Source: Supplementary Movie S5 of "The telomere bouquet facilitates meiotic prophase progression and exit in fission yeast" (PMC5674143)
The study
In meiotic prophase of Schizosaccharomyces pombe, telomeres cluster near the spindle pole body (SPB, the microtubule organising centre) as the 'telomere bouquet'. The authors use live single-cell imaging and an auxin-inducible degron to study what the bouquet does during meiosis.

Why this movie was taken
Bqt1, a protein needed to form the bouquet, carries a degron tag (Bqt1-AID) in cells expressing SCF-TIR1, so that auxin triggers its destruction. The cell is rdh54Δ (lacking a meiotic recombination factor), a background chosen for its longer late prophase. Auxin was present; by the general protocol it was added about 30 min before filming. Markers: chromosomes (histone Hht1-mCherry), microtubules (GFP-Atb2, tubulin) and the SPB (Sid4-Cerulean). The colours appear to be red, green and blue respectively, judged from the fluorophores. Single merged panel; each image is a 3.6 µm z sweep, deconvolved; one frame every 5 min, printed clock about 0 to 6 h 40 min. Scale bar 5 µm.

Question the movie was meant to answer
How do the chromosomes, microtubules and SPB behave through meiosis when Bqt1 is targeted for destruction during prophase?

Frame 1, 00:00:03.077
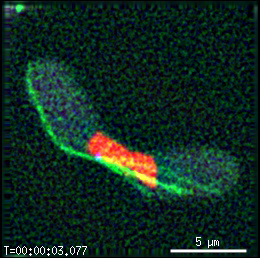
This is a zygote made by two fused fission yeast cells, and it is in meiotic prophase, at what looks like the horsetail stage. A single elongated nucleus, its chromatin marked by Hht1-mCherry, lies in the middle of the bent cell. The Sid4-labelled SPB sits at the nuclear edge near one end, and GFP-Atb2 microtubules run from there along the cortex toward both cell tips, with the brightest bundle passing beside the nucleus. No spindle has formed.

In other work, dynein pulls on such microtubules and sweeps the SPB back and forth. Bqt1, with Bqt2, links telomeres to the SUN–KASH bridge across the nuclear envelope, so the chromosomes are drawn along by their ends and homologues align. Cells that lack the bouquet from the start often build defective meiotic spindles. Here Bqt1 is targeted only once prophase is under way, and rdh54Δ extends the time available, so the movie can test whether the bouquet must persist until division.

Bqt1 and telomeres are unlabelled, so the frame cannot show how far degradation has gone. The stretched nucleus with its SPB near one end suggests that SPB and chromatin are still coupled or were until recently, but one time point cannot establish movement.

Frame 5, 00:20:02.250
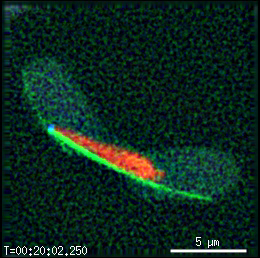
The zygote is in active horsetail movement, which the first time point could only suggest. The Sid4-marked SPB first travels toward one cell end, reverses, and by 20 min lies about 9 µm from its 10-min position, near the other arm of the zygote. The chromatin trails it, drawn to a point at the SPB at both extremes, with the bulk and a small knob lagging behind now. At 15 min, during the return, the SPB instead sits beside the chromatin, as expected while the pulling direction changes.

A long GFP-Atb2 bundle trails behind the SPB, with little tubulin visible ahead. This fits the known mechanism, in which cortical dynein pulls on leading microtubules as they shorten, though dynein is not labelled and 5-min sampling may miss turns.

Chromatin that still follows the SPB suggests that some telomere links, and so some Bqt1 function, probably persist. Drag through the nuclear envelope or non-telomeric contacts could also contribute. No spindle has formed.

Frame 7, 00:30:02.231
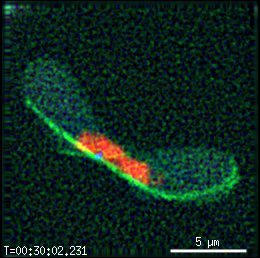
The zygote is still in horsetail movement, and the SPB makes another full crossing and turns back. By 25 min Sid4 lies about 10 µm from its 20-min position, in the opposite arm, with the chromatin again tapering to it and long GFP-Atb2 bundles trailing behind a short leading stub. The bundle overlying the chromatin then is probably a cytoplasmic array on the nuclear surface, seen in projection, rather than a spindle.

By 30 min the SPB is about 6.5 µm back toward mid-cell. Microtubules now reach along the cortex into both arms, one curving around a cell tip, so pulling forces may be more balanced at this moment.

The chromatin has become shorter and blunt-ended, with the SPB at its side. This resembles the mid-crossing state at 15 min, so it need not mean that the bouquet has dissolved. The 25-min taper argues for coupling up to then; partial Bqt1 loss remains possible. A faint chromatin knob still lies at one end, perhaps nucleolus-associated chromatin.

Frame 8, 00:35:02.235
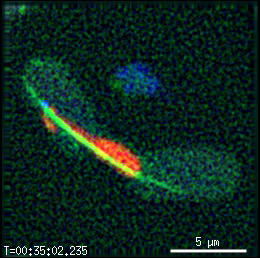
The zygote is still in horsetail movement, and the SPB continues the return begun by 30 min, moving a further 5 µm or so into the arm it was already heading for. The rear end of the chromatin advances only about 1 µm, so the nucleus is stretched from roughly 5.5 to 7.5 µm, with a thin chromatin strand reaching the SPB and the bulk lagging. That again fits a blunt mid-crossing shape at 30 min rather than lasting bouquet loss. Some SPB–chromatin coupling therefore persists, although a few attached ends could suffice.

A bright GFP-Atb2 bundle trails from the SPB along the nucleus, with a thinner, shorter array leading toward the cell tip, consistent with a net pull from ahead. With Sid4 at one end, this is not a bipolar spindle.

A second, shorter strip of chromatin lies across the bundle from the strand, and the two converge on Sid4 like the arms of a V; a fainter fold of this kind was present at 10 min. That is the shape expected of chromosome arms held at the SPB by their ends and trailing back from it, although a folded lobe of the nucleus could look the same.

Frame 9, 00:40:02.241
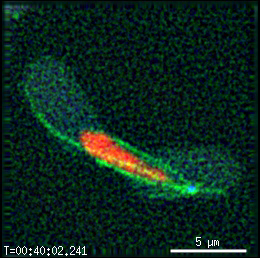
The zygote is still in horsetail movement: between frames the SPB reversed and crossed into the opposite arm, ending about 11 µm from its 35-min position. Chromatin polarity has flipped with it, the narrow end now pointing at Sid4 and the broad bulk lagging. The second chromatin strip seen at 35 min is no longer distinct, as expected of a transiently displaced chromosome arm or nuclear lobe rather than a lasting fragment.

Several GFP-Atb2 bundles trail from the SPB along both sides of the nucleus, one continuing along the cortex of the far arm, while only a stub about 2 µm long leads. The splayed array and single SPB show a cytoplasmic aster, not a spindle.

What differs is a gap of nearly 2 µm between visible chromatin and the SPB. Weakening telomere links as Bqt1 is lost could cause this, but so could a chromatin thread too faint to see, or SPB movement between channel exposures. The taper suggests that some coupling remains; whether the gap recurs will be informative.

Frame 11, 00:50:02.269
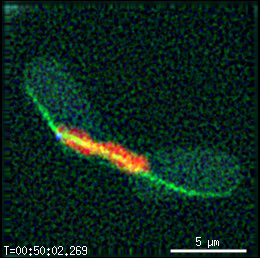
The SPB is still making horsetail sweeps, but most of the chromatin no longer keeps up with it. At 45 min Sid4 had gone about 1 µm farther into the arm, while the chromatin became shorter and blunt-ended and trailed by nearly 4 µm. The gap seen at 40 min has therefore recurred and widened, too much to blame easily on exposure delay. A straight, bright GFP-Atb2 bundle spans it with at most a trace of Hht1 beside it, so any chromosome link across the gap involves very little chromatin.

By 50 min the SPB has crossed about 10 µm to the opposite end of the chromatin, which responds: its near end extends about 1.5 µm to meet Sid4, its far end hardly moves, and a waist forms between two lobes. Part of the chromatin is thus still being pulled, through surviving attachments or through deformation of the nuclear envelope.

This uneven coupling is what progressive Bqt1 loss would probably produce: the motor-driven SPB keeps moving as telomere links weaken. It is not unique to bouquet loss, because csn1 mutants stalled in meiotic replication also show a moving nuclear tip whose bulk does not follow (PMC4359684). Microtubules reach into both arms from a single SPB, so no bipolar spindle is evident.

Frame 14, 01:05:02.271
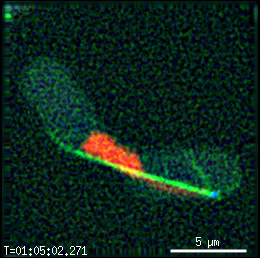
The SPB continues its horsetail sweeps and leaves most of the chromatin behind, but it still deforms it. By 55 min Sid4 had gone about 4 µm farther into the arm while the chromatin kept a short taper pointing after it, nearly 4 µm short. By 60 min the SPB had come back to within about 1 µm and the taper had recoiled by more than 1 µm. By 65 min the SPB had crossed some 10 µm into the opposite arm, and the main chromatin mass stayed compact and blunt, roughly 4 µm behind. The extension toward the SPB at 50 min was therefore probably real but reversible pulling on a mass that hardly travels.

Uncoupling is not complete. A dim Hht1 extension, about 3.5 µm long and holding roughly a tenth of the signal, now runs beside the bright trailing GFP-Atb2 bundle to within about 0.5 µm of the SPB. It may be one or a few chromosome arms still attached, or histone in a nuclear-envelope protrusion drawn out by the SPB.

Motor-driven SPB movement thus persists while most of the chromatin stops travelling with it, as expected if Bqt1-dependent telomere links are failing. The single SPB, at one end of the bundle, rules against a bipolar spindle.

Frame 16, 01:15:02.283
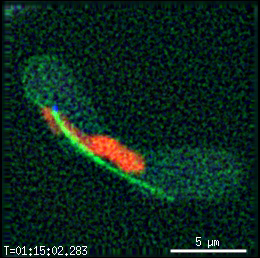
The SPB makes another horsetail crossing while the bulk of the chromosomes stays put and only its SPB-facing part is drawn along. Sid4 crosses about 10 µm by 70 min, back to the opposite end of the chromatin, whose near end extends about 1 µm to meet it. It then goes about 2.5 µm farther into that arm by 75 min, while the main Hht1 mass shifts by only about 0.5 µm.

About a fifth of the chromatin does follow. The extension has switched ends with the SPB and now tapers from the main mass beside the GFP-Atb2 bundle, reaching almost to Sid4. A second strip about 2 µm long lies across the bundle and meets it there, repeating the V seen at 35 min. This reversal and the convergence on the SPB argue for a mechanical link, either a few chromosome arms still attached or nuclear envelope drawn out with some histone inside. Partial Bqt1 loss would probably leave such uneven coupling.

At 70 min microtubules reach into both arms. By 75 min a bundle of about 10 µm trails and almost none leads, consistent with shortening of leading microtubules during the pull. No bipolar spindle has formed.

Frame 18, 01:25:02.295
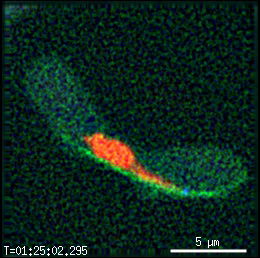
The SPB makes another horsetail crossing, and the chromatin that follows it behaves like an elastic tether on a nearly stationary main mass. By 80 min Sid4 has come back about 2 µm to lie roughly 1 µm from the chromatin. The extension and the second strip are no longer distinct, and the mass forms a single wedge pointing at the SPB. By 85 min the SPB has travelled about 8.5 µm, past the chromatin and into the opposite arm, drawing out a tapering Hht1 strand about 3 µm long that ends just short of Sid4, while the bulk barely moves.

Stretching and recoil toward whichever side the SPB occupies strengthen the case for a persistent mechanical link. The strip's return into the mass argues against a lasting fragment. A few surviving telomere attachments are plausible, but a nuclear-envelope protrusion carrying chromatin would look similar.

GFP-Atb2 microtubules reach into both arms at 80 min; by 85 min a long bundle trails and a shorter one leads, consistent with continued cortical pulling. There is still no bipolar spindle.

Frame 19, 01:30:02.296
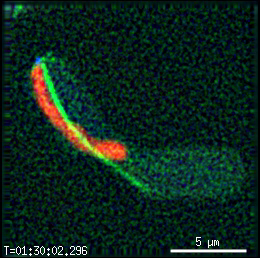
The SPB makes its longest net move so far, and this time much of the chromatin goes with it. Sid4 ends about 13 µm from its 85-min position, close to the opposite cell tip. The Hht1 mass is drawn into a thick band about 8–9 µm long that reaches to within roughly 0.5 µm of the SPB, with about half of the signal now beyond the region the mass occupied before. Its rounded rear lobe stays within about 0.5 µm of its former edge, so the nucleus stretches rather than moving as a whole.

The uncoupling is therefore partial or intermittent, because a pull can still reach most of the chromatin. Enough Bqt1-dependent telomere links may survive, perhaps on some chromosomes only. Nuclear-envelope drag could contribute, as could centromere contacts with the SPB, which in other work are often retained when telomere clustering fails (PMC5017736).

A GFP-Atb2 bundle of about 11 µm trails past the rear lobe, with only a short stub curving at the tip. With Sid4 at one end, it is not a bipolar spindle.

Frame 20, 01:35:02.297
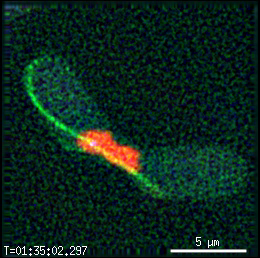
The SPB turns back from the cell tip and the stretched chromatin shortens with it. Sid4 moves about 6.5 µm toward mid-cell. The leading end of the Hht1 band withdraws by nearly 6 µm, while the opposite end shifts only about 1 µm in the direction of SPB travel. The band thus shortens from 8–9 µm to a two-lobed mass about 4.5–5 µm long, with no visible chromatin left near the tip. The stretch was therefore reversible, as expected for chromatin or nuclear envelope pulled under tension and then relaxed.

The SPB now overlies the chromatin about 1 µm from one end. This does not show whether the links survived or gave way and let the chromatin recoil; the next excursion is a better test.

GFP-Atb2 microtubules extend into both arms, one curving around the tip the SPB just left, and the other running past the nucleus. This resembles earlier mid-crossings, when pulling forces may be more balanced. With one central Sid4 focus and long cortical microtubules, this is still a cytoplasmic array, not a spindle.

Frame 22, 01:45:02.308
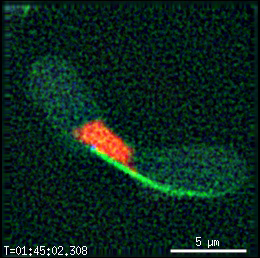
The SPB makes another out-and-back sweep, and only part of the chromatin follows. By 1:40 Sid4 has moved about 7 µm into the opposite arm, drawing the near side of the Hht1 mass into a taper roughly 2.5 µm long that stops about 2 µm short of it, while the bulk hardly shifts. By 1:45 the SPB is back within about 0.5 µm of its 1:35 position, beside chromatin that has recoiled into a blunt block, with a dim remnant where the taper was.

This was the next test after the 1:30 stretch: some mechanical link survived it, but towing is weaker this time. Uneven loss of Bqt1-dependent attachments would probably do this, though envelope drag remains possible.

At 1:45 one bright GFP-Atb2 bundle of about 9–10 µm trails from the SPB, with almost none ahead. Leading microtubules may have shortened during pulling, or the trailing bundle may be pushing. With Sid4 at one end, it is not a bipolar spindle.

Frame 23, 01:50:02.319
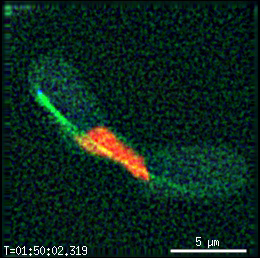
The SPB goes about 5 µm farther into the arm it was heading for, and this time it draws out no visible chromatin. The near edge of the Hht1 mass stays within about 0.5 µm of its former place, leaving a gap of nearly 4 µm spanned only by GFP-Atb2 microtubules. The chromatin instead narrows at its far end, which extends roughly 1 µm away from the SPB. That is the reverse of the taper seen when chromosomes are towed, and it makes this the clearest uncoupling since the 1:30 stretch. Further loss of Bqt1-dependent links would explain it, but towing has returned after earlier gaps, and a thread too faint to see could remain.

The far point lies along the trailing bundle, so microtubules on the nuclear surface are probably deforming the nucleus, though incomplete recoil from 1:40 could contribute. The bundle crosses the chromatin in projection and thins out beyond it. With Sid4 at its leading end, well outside the chromatin, it is still a cytoplasmic array rather than a bipolar spindle.

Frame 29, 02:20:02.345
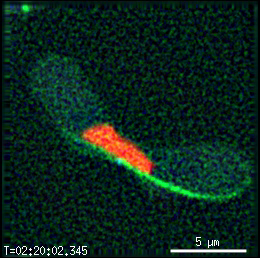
The SPB keeps sweeping from arm to arm, but the chromosomes have stopped following it. After crossing more slowly over 15 min, Sid4 makes two consecutive jumps of about 13 µm between opposite arms, then returns to the side of the nucleus by 2:20. At each extreme (2:05, 2:10, 2:15) it lies about 4 µm beyond the Hht1 mass, which stays blunt and about 5 µm long, shifts by well under 1 µm, and sends out no visible strand. The earlier tether has therefore probably failed or become too thin to see, consistent with further loss of Bqt1-dependent telomere links. Its absence also weakens the case for envelope drag as its main cause.

At 2:00 the chromatin briefly bows around a dark notch beside the GFP-Atb2 bundle. This is perhaps the nucleolus or local envelope deformation, since it is gone 5 min later.

The long bundle trailing from the single Sid4 focus at 2:20 shows that the motility machinery still works and no spindle has formed.

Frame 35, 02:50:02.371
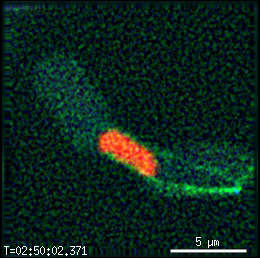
The SPB is still sweeping from arm to arm without the chromosomes. After a near-pause to 2:25, Sid4 moves about 7 µm into one arm. It then makes two consecutive shifts of nearly 10 µm, into the opposite arm by 2:40 and back by 2:45, and reaches roughly 5.5 µm beyond the Hht1 mass by 2:50. The mass stays blunt, barely moves, and is somewhat shorter at about 4.5 µm. This supports lasting uncoupling, as expected from further loss of Bqt1-dependent telomere links.

A small dim Hht1 corner points toward the SPB at 2:40, so a residual contact or local envelope pull is possible, but it does not extend into a strand. The SPB is probably drawing out a narrow, chromatin-poor nuclear-envelope extension, though the envelope is unlabelled.

GFP-Atb2 bundles at times reach both ways from the SPB, but by 2:50 the brightest part trails for about 3.5 µm and fades toward the nucleus, with fainter fibres around the tip. Motility therefore persists, and no spindle has formed.

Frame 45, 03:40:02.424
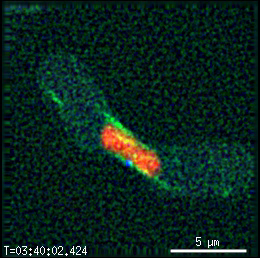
The zygote appears to have left the horsetail stage and entered late prophase. After crossing about 9 µm from the cell tip to the nucleus by 3:00, Sid4 stays beside the chromatin, moving by at most about 2 µm between the sampled times through 3:40, although a brief excursion could be missed. Earlier pauses ended within about 15 min; this one has lasted some 40 min.

The GFP-Atb2 array changes as well: the bright SPB-focused bundle, still strong at 3:05, gives way to several thinner bundles. From 3:25 some run along the nuclear flank opposite the SPB, with a short one isolated in one arm, so not all are clearly anchored at Sid4. Reduced SPB-anchored microtubules, or less cortical dynein pulling, would probably leave the SPB at rest.

The Hht1 mass stays about 5 µm long with a transient waist at 3:25, perhaps indented by the microtubules crossing there. SPB contact with its side does not show restored telomere links. The single Sid4 focus and bundles extending past the chromatin argue against a bipolar spindle.

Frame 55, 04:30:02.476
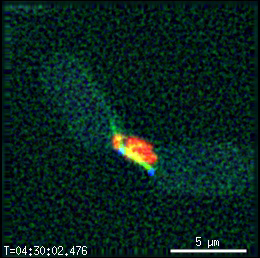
The zygote has entered meiosis I and built a bipolar spindle. Sid4 remains one resolvable focus beside the chromatin through 4:20; by 4:30 two foci lie about 2.4 µm apart, joined by a straight, bright GFP-Atb2 bar, so the duplicated SPBs have separated. This supports the late-prophase reading at 3:40.

The microtubule system was remodelled first: the isolated bundle in one arm fades after 4:05, and by 4:15 tubulin is concentrated near the SPB, in a band across the chromatin and a short stub beyond it. That band may include early spindle microtubules. Meanwhile Hht1 chromatin compacts from about 5 to 3.5 µm, probably through condensation.

In other work, bouquet or centromere contact with the SPB promotes local envelope disassembly and spindle formation. Here earlier bouquet contact, residual Bqt1 or centromere contact may have sufficed. Most chromatin lies to one side of the spindle, with a small lobe near one pole; whether all chromosomes are captured is unclear, and none has visibly segregated.

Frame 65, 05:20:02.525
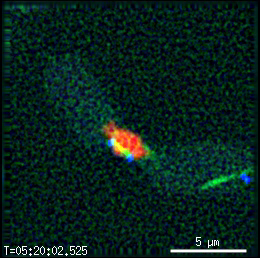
The zygote has carried out meiosis I without dividing its chromosomes, and has now begun a meiosis II spindle. The Sid4 poles separate from 2.4 to about 5 µm by 4:45, 9 µm by 4:55 and 10 µm by 5:00–5:05. Elongation speeds up as in anaphase, but with no clear metaphase pause; the companion no-auxin spindle stays near 3 µm for about 15 min first. Nearly all Hht1 chromatin stays with one pole, and none is visible at the other.

One lump, probably a lagging chromosome or part of one, lies along the spindle from 4:55. It is back against the main mass by 5:10 and no longer distinct at 5:20. Meanwhile the spindle bows, fades and breaks down, leaving a fragment of about 2.5 µm near the distal pole. A short GFP-Atb2 bar then joins two Sid4 foci 1.6 µm apart beside the chromatin, while the distal Sid4 signal also looks double.

So a bipolar spindle with working elongation was not enough. Elongation without a pause suggests that chromosomes put little tension on it. Perhaps the distal SPB never captured kinetochores, because bouquet loss impaired centromere function or SPB insertion into the envelope. Without auxin, the companion cell sends chromatin to both poles with only small laggards; if its strain is the same, rdh54Δ alone could explain lagging but not one-sided retention.

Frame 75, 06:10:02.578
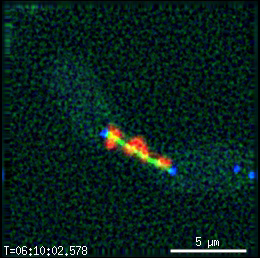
The zygote now runs its second division with one pair of SPBs and, as far as Hht1 shows, essentially all of its chromatin. The proximal spindle grows from 1.6 to about 3.2 µm by 5:30 and holds near 3.5 µm through 5:55, a metaphase II-like plateau that the meiosis I spindle lacked. It then lengthens to 5.2 µm by 6:10, most of that after 6:00, which suggests anaphase onset. Until then the bulk sits toward one pole, with only a small lump near the other. By 6:10 the chromatin has broken into a cluster at each pole and a larger mass still mid-spindle. Both poles of this spindle can therefore gather chromosomes, unlike in meiosis I, where one pole got none, but they do so unevenly; faulty attachments or rdh54Δ recombination defects could cause the lag.

The distal Sid4 signal resolves into two foci about 1 µm apart, confirming the doubling suspected at 5:20. No GFP-Atb2 joins them once the old spindle fragment fades by 5:35. Without chromatin, and probably without proper nuclear-envelope insertion, this SPB pair apparently cannot build a spindle.

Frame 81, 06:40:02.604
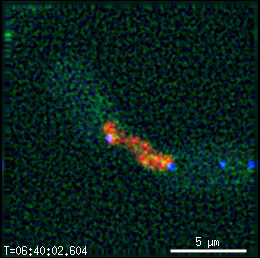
The zygote goes through anaphase II and exits it without cleanly separating its chromosomes. The spindle lengthens from 5.2 to about 7.8 µm by 6:25, while the Hht1 mass at mid-spindle is drawn out into a chain toward the pole facing the distal SPB pair. GFP-Atb2 dims by 6:25 and the spindle is essentially gone by 6:35. The poles then recoil to about 4.5 µm, leaving a small cluster at one pole, a larger one at the other and chromatin still linking them.

That recoil suggests an elastic connection, either entangled or unresolved chromatin or an undivided nuclear envelope, that relaxed once the spindle stopped pushing. Unrepaired recombination intermediates in rdh54Δ could contribute.

The distal Sid4 foci drift from about 1 to 1.9 µm apart without building a spindle, so SPB duplication and separation were not sufficient.

Targeting Bqt1 for destruction was thus followed by SPB–chromosome uncoupling, a one-sided meiosis I and an incomplete meiosis II. In the companion cell without auxin, the chromatin stays at the SPB through prophase and ends as four compact masses, so auxin-induced Bqt1 loss is the likelier cause if the strain is the same. One cell of each kind, with Bqt1 unlabelled here, is not proof.

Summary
In fission yeast meiotic prophase, cytoplasmic microtubules and, in other work, dynein (PMC4359684) sweep the SPB between cell tips. Bqt1-dependent telomere links make the chromosomes follow. This zygote began that way: until about 0:40 its chromatin tapered toward the SPB at each extreme, sometimes as a V converging on it. From 0:45 the bulk lagged and was towed only partly and intermittently, with one large reversible stretch at 1:30. By 2:05–2:50 the SPB crossed the cell while the chromatin stayed compact and nearly still, 2–5.5 µm away at the extremes, so motility outlasted coupling.

SPB sweeping ceased around 3:00, the microtubule array thinned and the chromatin condensed. A bipolar meiosis I spindle was visible at 4:30 and lengthened with no clear metaphase pause to about 10 µm by 5:00, but nearly all chromatin stayed with one SPB. That pole's duplicated SPBs formed a second spindle by 5:20, which held near 3.5 µm and elongated after 6:00. The chromatin separated unevenly and remained connected at 6:40, while the distal SPB pair separated without building a visible spindle.

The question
The movie answers the descriptive question clearly for this cell, but the causal one only partly. With Bqt1 targeted, the SPB and its microtubules kept sweeping while the chromosomes progressively stopped following (0:45, 1:50, 2:05–2:50). A bipolar meiosis I spindle still formed and elongated (4:30–5:00), yet chromatin segregated to one side. In meiosis II, only the chromatin-associated SPB pair made a spindle, and division was incomplete (5:20–6:40).

The companion movies favour bouquet loss as the cause. Without auxin, the SPB stays within about 1 µm of the chromatin throughout prophase, the meiosis I spindle pauses near 3 µm, and both poles receive chromatin, with small lagging pieces. In another auxin-treated cell the chromatin also falls several µm behind the SPB and a monopolar spindle follows. Each is a single cell, the strains are presumed to match, and Bqt1, telomeres and kinetochores are unlabelled here. A no-degron rdh54Δ cell in auxin and counts of many cells are still needed.

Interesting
1. Uncoupling was intermittent: chromatin stretched to 8–9 µm at 1:30 and recoiled by 1:35. A few surviving telomere, centromere or envelope links could act as elastic tethers. The stretching is clear, the link uncertain, and csn1 mutants stalled in meiotic replication also leave the nuclear bulk behind (PMC4359684). Label Taz1, centromeres and the nuclear envelope together, and quantify Bqt1.

2. One meiosis I SPB kept almost no chromatin, and its duplicated daughters then built no visible spindle; in the monopolar companion, too, an SPB away from the chromatin makes none. It may have lacked kinetochore capture or envelope insertion, or later been left outside a nucleus supplying spindle factors. In other work, an SPB lacking both telomere and centromere contact detaches from the nucleus and spindles fail (PMC5017736). The asymmetry is clear, the mechanism a guess. Image Cut11, kinetochores and a nuclear-import reporter, and ask whether tethering centromeres to the SPB restores both poles.

3. After the second spindle vanished, its poles recoiled from about 7.8 to 4.5 µm with chromatin between them. Unresolved recombination intermediates, persistent cohesion or an undivided envelope could pull them back. I am fairly sure of the recoil, less so of its cause. Compare rec12Δ cells with rdh54Δ and rec12Δ rdh54Δ cells, and image Rec8 and the envelope, at shorter intervals.

